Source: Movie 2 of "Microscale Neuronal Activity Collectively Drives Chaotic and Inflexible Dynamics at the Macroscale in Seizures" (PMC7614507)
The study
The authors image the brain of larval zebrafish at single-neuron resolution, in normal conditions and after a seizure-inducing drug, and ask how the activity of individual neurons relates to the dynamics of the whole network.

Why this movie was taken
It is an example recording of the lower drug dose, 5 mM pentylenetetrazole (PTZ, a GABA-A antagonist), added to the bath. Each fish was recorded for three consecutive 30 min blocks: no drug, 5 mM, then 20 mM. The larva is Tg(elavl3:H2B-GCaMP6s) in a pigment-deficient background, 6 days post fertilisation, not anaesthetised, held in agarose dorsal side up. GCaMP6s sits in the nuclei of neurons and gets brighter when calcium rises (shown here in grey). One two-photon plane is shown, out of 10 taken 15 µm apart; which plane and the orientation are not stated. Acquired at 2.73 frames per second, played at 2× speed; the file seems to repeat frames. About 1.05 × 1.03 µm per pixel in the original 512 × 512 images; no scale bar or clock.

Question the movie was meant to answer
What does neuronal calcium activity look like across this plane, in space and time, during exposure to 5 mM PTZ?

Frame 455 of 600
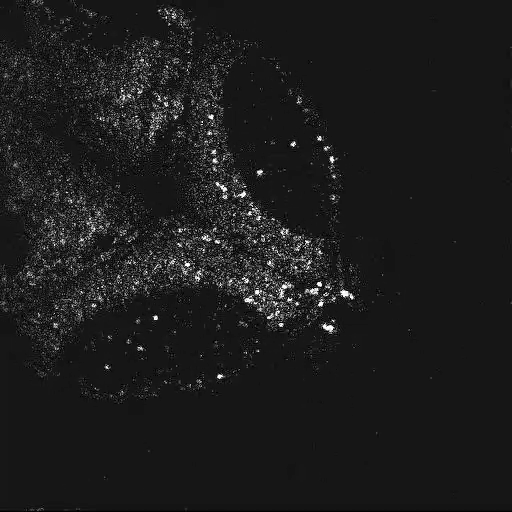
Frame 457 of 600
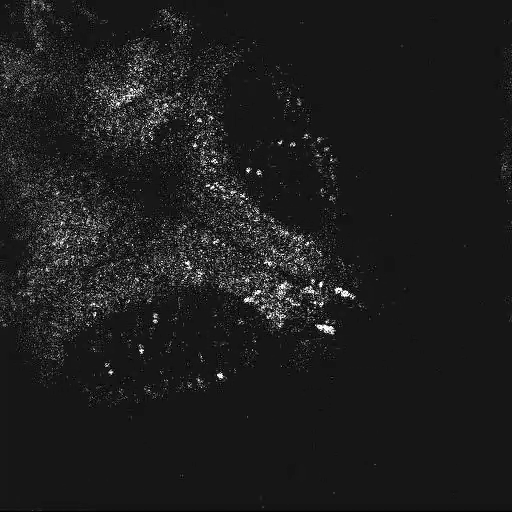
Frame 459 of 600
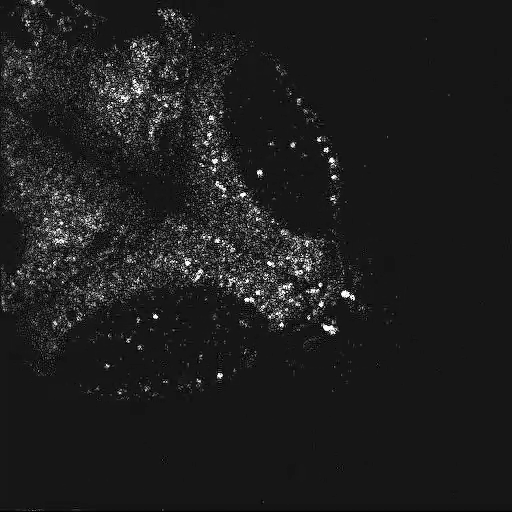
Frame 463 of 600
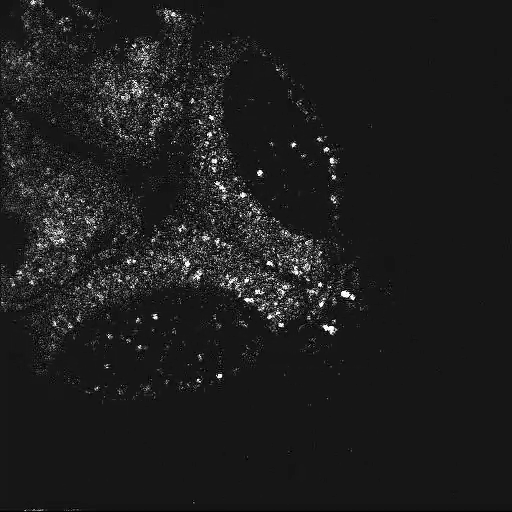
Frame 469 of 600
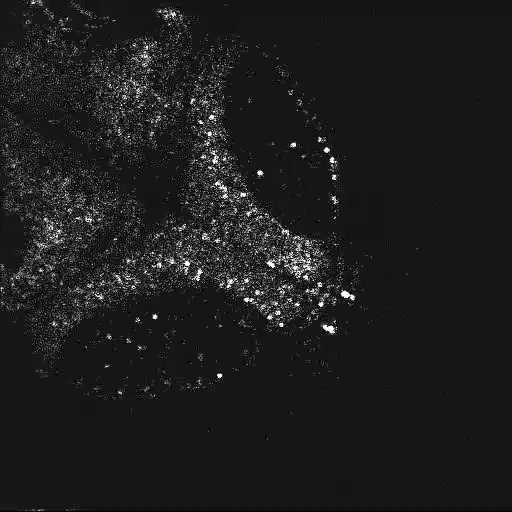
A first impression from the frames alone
One isolated, two-sided hindbrain-side burst at the low dose, resembling a single cycle of the 20 mM state, with most of the tectum left out. Frames: the tissue roughly doubles in brightness on both sides by frame 459. More than half of its nuclei rise by a third or more, and the rise then clears over about ten seconds. The typical tectal band nucleus hardly changes. The summary's comparison: the drug-free clip never exceeds 1.3-fold here, whereas at 20 mM this tissue doubles repeatedly with the tectum rising too. Inference: the hindbrain-side circuit may have a lower ignition threshold under partial GABA-A block, and what the higher dose adds may be repetition and coupling to the tectum. The alternative is ordinary swim-related input to cerebellar granule cells, since it happens around a twitch.

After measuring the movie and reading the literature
One twitch-linked two-sided cerebellum burst under low PTZ
During the low dose of a seizure-inducing drug, both sides of a young zebrafish's probable cerebellum lit up together once, around the only clear twitch in the clip, and the pattern did not match the repeated bursts seen at the high dose, so ordinary movement-related activity explains it at least as well as a miniature seizure.

One event, in one plane of one fish, is what there is. The tissue behind the two tectal bands, by position the cerebellum, brightens on both sides from frame 454, doubles by 459 and fades over about eight seconds. Of 210 nuclei there, 56% rise by a third or more, against at most 24% in other windows; the median tectal nucleus does not change.

The cause could not be tested: there is no tail recording, no matched drug-free twitch and no second fish. That comes first because the interpretation depends on it.

The signal is real. A residual tissue shift outlasts the brightness, and nuclei peak and decay on their own schedules, which a focus jump would not produce.

Timing does not settle cause. Brightness starts at 454. The caudal tectum next to it seems to shift in that frame, but the neuropils are still; the right one moves at 455, and everything jerks at 457. So the signal begins zero to one frame before detectable movement and about a second before the main jerk. A movement command, or a discharge that causes the twitch, both fit. Counting against widespread early activity, only 25% of 197 nuclei are raised in those first frames, within the null. This is the clip's only sustained movement, and granule cells are known to carry motor signals broadly.

The drug-free clip stays below 1.32-fold, but none of its 401 sampled frames shows a comparable twitch. It is not a control for movement.

The likeness to the 20 mM state fails where it can be measured. The relative-change map matches none of 49 cycles (best correlation 0.20), although both maps are reliable and cycles resemble one another (median 0.73). The event's rostral-first order is equalled by 1 of 49 cycles. In favour of a likeness, both are two-sided, a similar share of cerebellar nuclei joins, and 20 mM cycles also follow tiny displacements on average, though only 7 of 46 exceed 0.3 pixel. Stronger tectal coupling at 20 mM is slight: 23% of nuclei in a typical cycle against 16% here. Saturation and frame skipping limit these comparisons.

The source paper's 5 mM data, in Figures 1E and 5, have no regional split, and I found no mention of the event. Published work shows preictal recruitment of tectum and cerebellum, and dose data put tectum before cerebellum, against a lower cerebellar threshold.

I conclude: event confirmed; 'single 20 mM cycle' not supported; movement-linked activity about 50%, isolated epileptiform discharge about 42%.

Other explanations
1. Isolated epileptiform discharge that drove the twitch (about 42%). 
For: PTZ; size; two-sidedness; brightness 3 frames before the main jerk; 20 mM cycles also follow small displacements (0.14 px against null max 0.106 in 2000 shifts), although only 7 of 46 cycles exceed 0.3 px and 18 of 46 exceed 0.2 px; published preictal cerebellar recruitment. 
Against: published dose data put tectum first.

1a. Its narrower form, 'a single cycle of the 20 mM state' (under 10%, included above). 
Against: event dF/F map against 49 cycles, median correlation 0.02, best 0.20, while both maps are reliable (split-half 0.94 and 0.97) and a cycle matches the other cycles at median 0.73 (minimum 0.08). Rostral-first order (0.68) is reached by 1 of 49 cycles, and only 12 of 49 are above zero. 20 mM cycles repeat about every 7.3 s from a raised floor. 
For: both are bilateral and cerebellum-heavy; on the matched measure 66% of cerebellar nuclei rise here and a median 67% at 20 mM; raw maps correlate 0.60, no better than resting brightness (0.64). Caveat: the 20 mM file is partly saturated, sampled every second frame, and may sit in a slightly different plane.

2. 'The high dose adds tectal coupling': weak. Tectal nuclei rising by a third: 16% here, median 23% at 20 mM (range 4-66%); null max here 27%.

3. Focus or displacement artefact (about 5%). For: up to about 1 px shift after 457 and lower image correlation. Against: brightness rises before the big shift; shift outlasts brightness; nuclei decay heterogeneously.

4. Sensory feedback alone (about 3%): brightness is not later than movement.

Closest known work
Nearest: PMC6707163 (opened, passages). At 20 mM PTZ, before the generalised seizure, the share of active neurons rises significantly only in optic tectum and cerebellum, and correlations rise locally. Same: cerebellar recruitment before generalisation. Differs: tectum changes most; population averages, not one twitch-linked burst.

PMC6374073 (opened, passages): Purkinje imaging and recordings; motor activity broadly represented in granule cell signals. Same: tissue, movement link. Differs: no PTZ.

PMC9139036 (opened): 1-2.5 mM PTZ raises event frequency in tectum (and thalamus at 2.5); cerebellum and hindbrain join at 7.5 mM. Speaks against a lower cerebellar/hindbrain threshold.

PMC6424556 (opened, passages): PTZ events spread anterior to posterior; 4-AP gives low-amplitude transients in cerebellum and hindbrain only. Same: caudal-only events exist. Differs: drug.

PMC6124808 (opened, passages): 20 mM PTZ modelling with cerebellum and rhombomeres; no such event in the passages read.

PMC5701187 (title and abstract opening only): granule-neuron populations in optokinetic behaviour.

Left as new: one example at 5 mM of a cerebellum-heavy, rostral-first, twitch-linked burst with little tectal change.

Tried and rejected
1. 'Rise and motion start in the same frame' (my earlier statement): it rested on a reference that included the baseline frames. The out-of-sample test leaves a 0-1 frame lead; caudal-tectum shifts at 454 may be biased by the brightening next to them.
2. A clean 3-frame lead of brightness over all movement: also rejected, since the right neuropil moves by 455.
3. Most nuclei active before the jerk: not found (25% of 197, null max 32%).
4. Focus-shift artefact: rejected.
5. Same spatial map as 20 mM: whole-plane correlation 0.61 reflects tissue brightness; dF/F gives 0.04 with the mean cycle.
6. Repeated frames: none detected.
7. Twitch missed in Movie 1 by keeping every second frame: decimated Movie 2 still shows the event, so one with this lasting shift should have been seen; a briefer one could be missed.

